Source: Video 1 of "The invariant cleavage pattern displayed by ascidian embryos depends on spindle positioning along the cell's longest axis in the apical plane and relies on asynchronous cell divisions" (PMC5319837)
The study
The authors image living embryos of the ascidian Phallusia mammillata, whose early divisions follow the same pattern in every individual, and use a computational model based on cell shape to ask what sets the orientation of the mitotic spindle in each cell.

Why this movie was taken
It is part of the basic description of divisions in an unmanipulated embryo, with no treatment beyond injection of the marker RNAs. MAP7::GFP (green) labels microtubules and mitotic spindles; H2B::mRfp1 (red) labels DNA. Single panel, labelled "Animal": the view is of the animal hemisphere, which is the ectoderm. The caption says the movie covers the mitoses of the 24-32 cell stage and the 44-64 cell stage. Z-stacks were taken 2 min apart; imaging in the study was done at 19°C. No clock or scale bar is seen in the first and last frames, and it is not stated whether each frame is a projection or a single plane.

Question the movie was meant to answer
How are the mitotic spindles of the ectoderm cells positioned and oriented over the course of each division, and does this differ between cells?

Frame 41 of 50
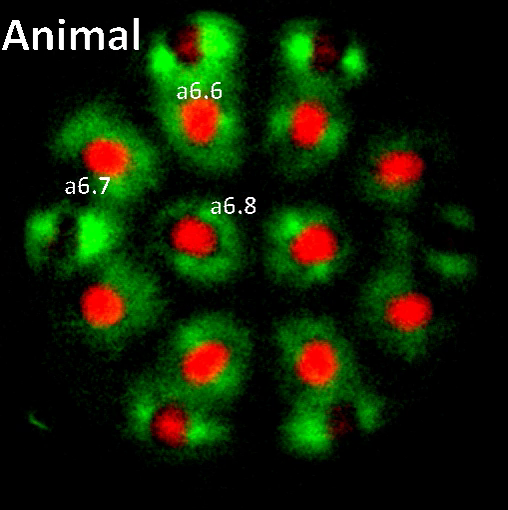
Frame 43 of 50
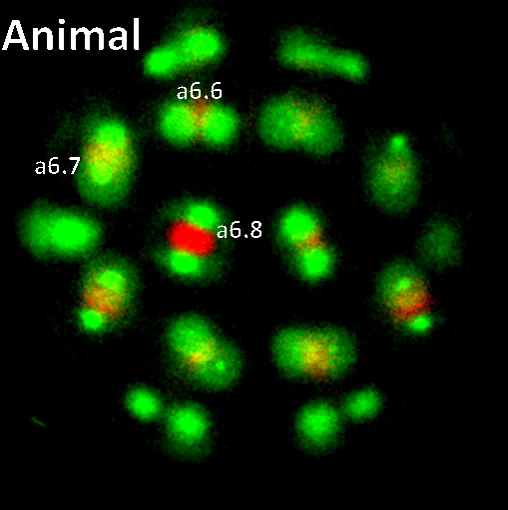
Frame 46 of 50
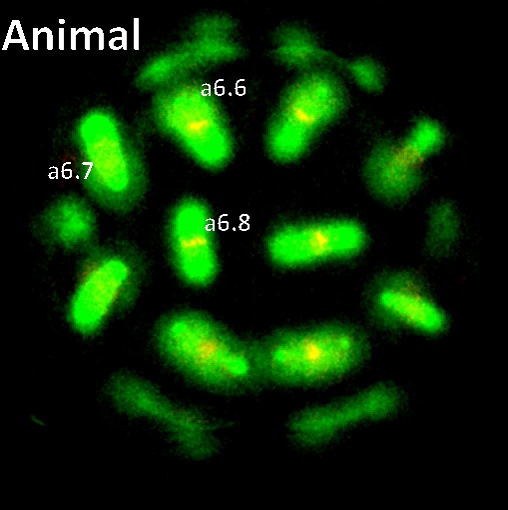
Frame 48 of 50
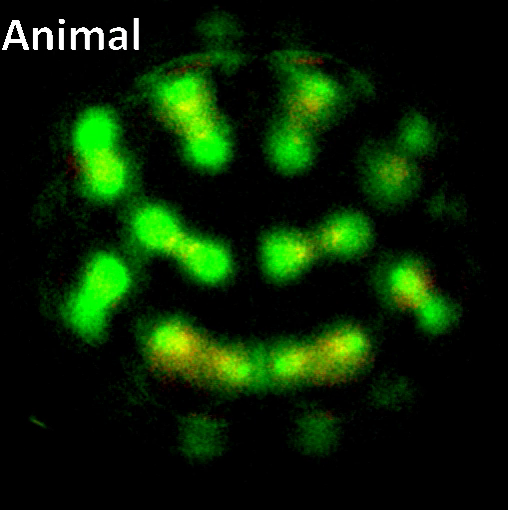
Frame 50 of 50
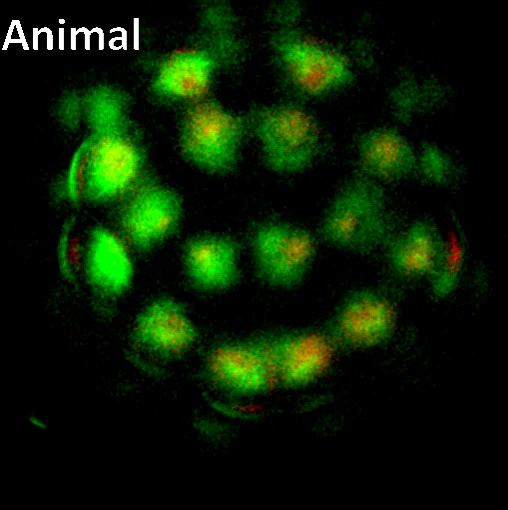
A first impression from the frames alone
Mirror-partner a6.8 spindles start and end roughly as mirror images but turn by opposite routes, both in the same sense. Seen: at frame 43 the two axes are near mirror images, each with its anterior pole nearer the midline. Both end with the inner pole posterior and the outer pole anterior. The labelled spindle gets there by passing through the front-to-back axis (frames 45-47). Its partner passes through the transverse axis (frames 44-46). By eye each turns about 70-85°, both in the same sense as viewed, where mirror-symmetric motion would need opposite senses. Whole-embryo rotation is excluded because the a6.6 pair turns in opposite senses in the same frames. The notes explain the a6.8 divergence by timing alone, but a delay cannot change the route. Inference: each spindle forms almost perpendicular to a non-polar target axis, near an unstable balance point, so a small initial offset decides which way it turns. The final axis would then be invariant while the route is not. The centrosome that starts anterior-medial would go to the outer daughter on one side and the inner daughter on the other, so centrosome inheritance would not be fixed in this lineage.

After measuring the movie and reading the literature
Mirror-partner spindles turn the same way
In one sea squirt embryo, the division spindles of one left-right pair of cells started as near mirror images but both turned about 80 degrees counterclockwise, possibly because each began almost crosswise to its cell's long axis, where a few degrees could decide which way it swings.

What cannot be tested comes first: there is one embryo, one a6.8 pair, one 2D view at 2-min steps, no other movie, and no centriole marker. Whether the turning sense varies between embryos is unknown, and my shape test of its cause came out mixed.

Sea squirt embryos divide in a fixed bilateral pattern, so left and right partner cells are expected to behave as mirror images. In this movie both a6.8 spindles (2 of 2) turn the same way. At frame 43 the left axis lies at 69° and the right at 115°, mirror images to 4°. Both then turn counterclockwise by about 80°, the left through the front-back axis, the right through the transverse axis. No step exceeds 38°, so a hidden opposite turn is unlikely. The embryo rotates by at most 0.6°. Of five partner pairs, three move in opposite senses; a6.8 and b6.8 do not. The a6.8 ends are 13-21° from mirror symmetry.

Fig. 1C appears to show this embryo at frames 44 and 47: angles and the 6-min gap match. Against its predicted axes, read by eye, the left spindle starts about 87° from target, a tie, and the right about 77° counterclockwise against 103° clockwise. In my torque model on hand-digitised outlines both starts are nearly undecided (counterclockwise in 58/90 and 63/90 jittered runs at frame 43), whereas a6.6 left is clear (82/90 correct). This supports a start near the balance point for this pair.

The same model is a poorer guide to direction. Its majority sign is right in 4 of 6 central cells at frame 43 and 5 of 6 at frame 44. It fails for b6.8 right, and with narrow asters it favours the wrong sense for left a6.8. The mean a6.8 prophase deviation of 47° (n=13) shows that near-perpendicular starts are not general. A small left-right shape difference acting from near balance is therefore my preferred cause (inference, about 60%); a chiral bias (worm precedent), another cue or a depth artefact remain.

The anterior-medial pole goes outer on the left and inner on the right by frame-to-frame following; centrosome inheritance itself is untested.

The paper describes the rotation and plots angular deviation. I found no mention of turning sense, and its figure omits the frames between. Searches found no report of opposed routes in partner cells. What is new is a small, single-embryo case of shape-type spindle turning.

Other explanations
1. Chiral turning bias (about 15%). For: a6.8 and b6.8 pairs both move CCW, and the shape model fails to explain b6.8 right; same-handed skews are known in C. elegans AB cells (PMC7394549). Against: 3 of 5 pairs turn in opposite senses in the same frames, and the a6.8 turn runs from prometaphase to early anaphase, while the worm skew accompanies cytokinesis.
2. Missed turn or pole swap through depth (about 8%). For: single 2D view, 2-min steps, pole separation dips to 28-37 px at f44-45. Against: all steps at most 38°, the main turn is one-way, elongation stays at least 1.9 at f43-47, spindle length is also short in little-turning b6.8, and the paper says both a6.8 poles stay in the imaging plane. Not excluded without z-stacks.
3. Whole-embryo rotation: excluded, at most 0.6°.
4. Timing: a one-frame lag is real. It cannot reverse the sense at equal shape, but the earlier cell could change the later cell's shape (about 7%); untested.
5. Another directional cue (neighbours, cortical polarity) differing left to right (about 10%); untested.

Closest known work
Nearest opened: PMC5319837, the source. Same movie, rotation and long-axis torque model. Left as new: the opposed routes of the a6.8 partners (2 of 2 spindles, one embryo) and their starts near the shape-set unstable axis.
PMC7394549 (passages read): same-handed C. elegans spindle skews from chiral cortical flow; differs in mechanism, phase and organism.
PMC4978527 (passages read): ascidian last epidermal division; membrane invagination near the mother centriole/basal body; centrosome asymmetry, no turning sense.
PMC11165716 (passages read): Drosophila metaphase reorientation by shape and stress; no opposed partner routes seen.
PMC8691831 (keyword search only, one match in its references): ascidian unequal divisions.
PMC4958339 (opened, no keyword match).
PMC11194556 (abstract only): a short-axis spindle corrected by whole-cell rotation.
Negishi and Yasuo 2015 (A6.1/A6.2 rotation), cited by the source, was not found and not read.

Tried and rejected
Embryo rotation (at most 0.6°). Repeated or spliced frames f37-48 (all differ). Label contamination (white text masked; two methods agree). Opposite turn between frames (needs about 142°). Universal handedness (3 of 5 pairs oppose). A strict torque prediction of turning sense (mixed: 4 of 6 cells at f43, 5 of 6 at f44, and aster-width dependent for left a6.8). Using Fig. 1C as a repeat (same embryo by angles). Figs 6 and 8 panels give one time point each. Axis fits with large spread (e.g. right a6.8 f42 and f49, right a6.6 f48) were not used.

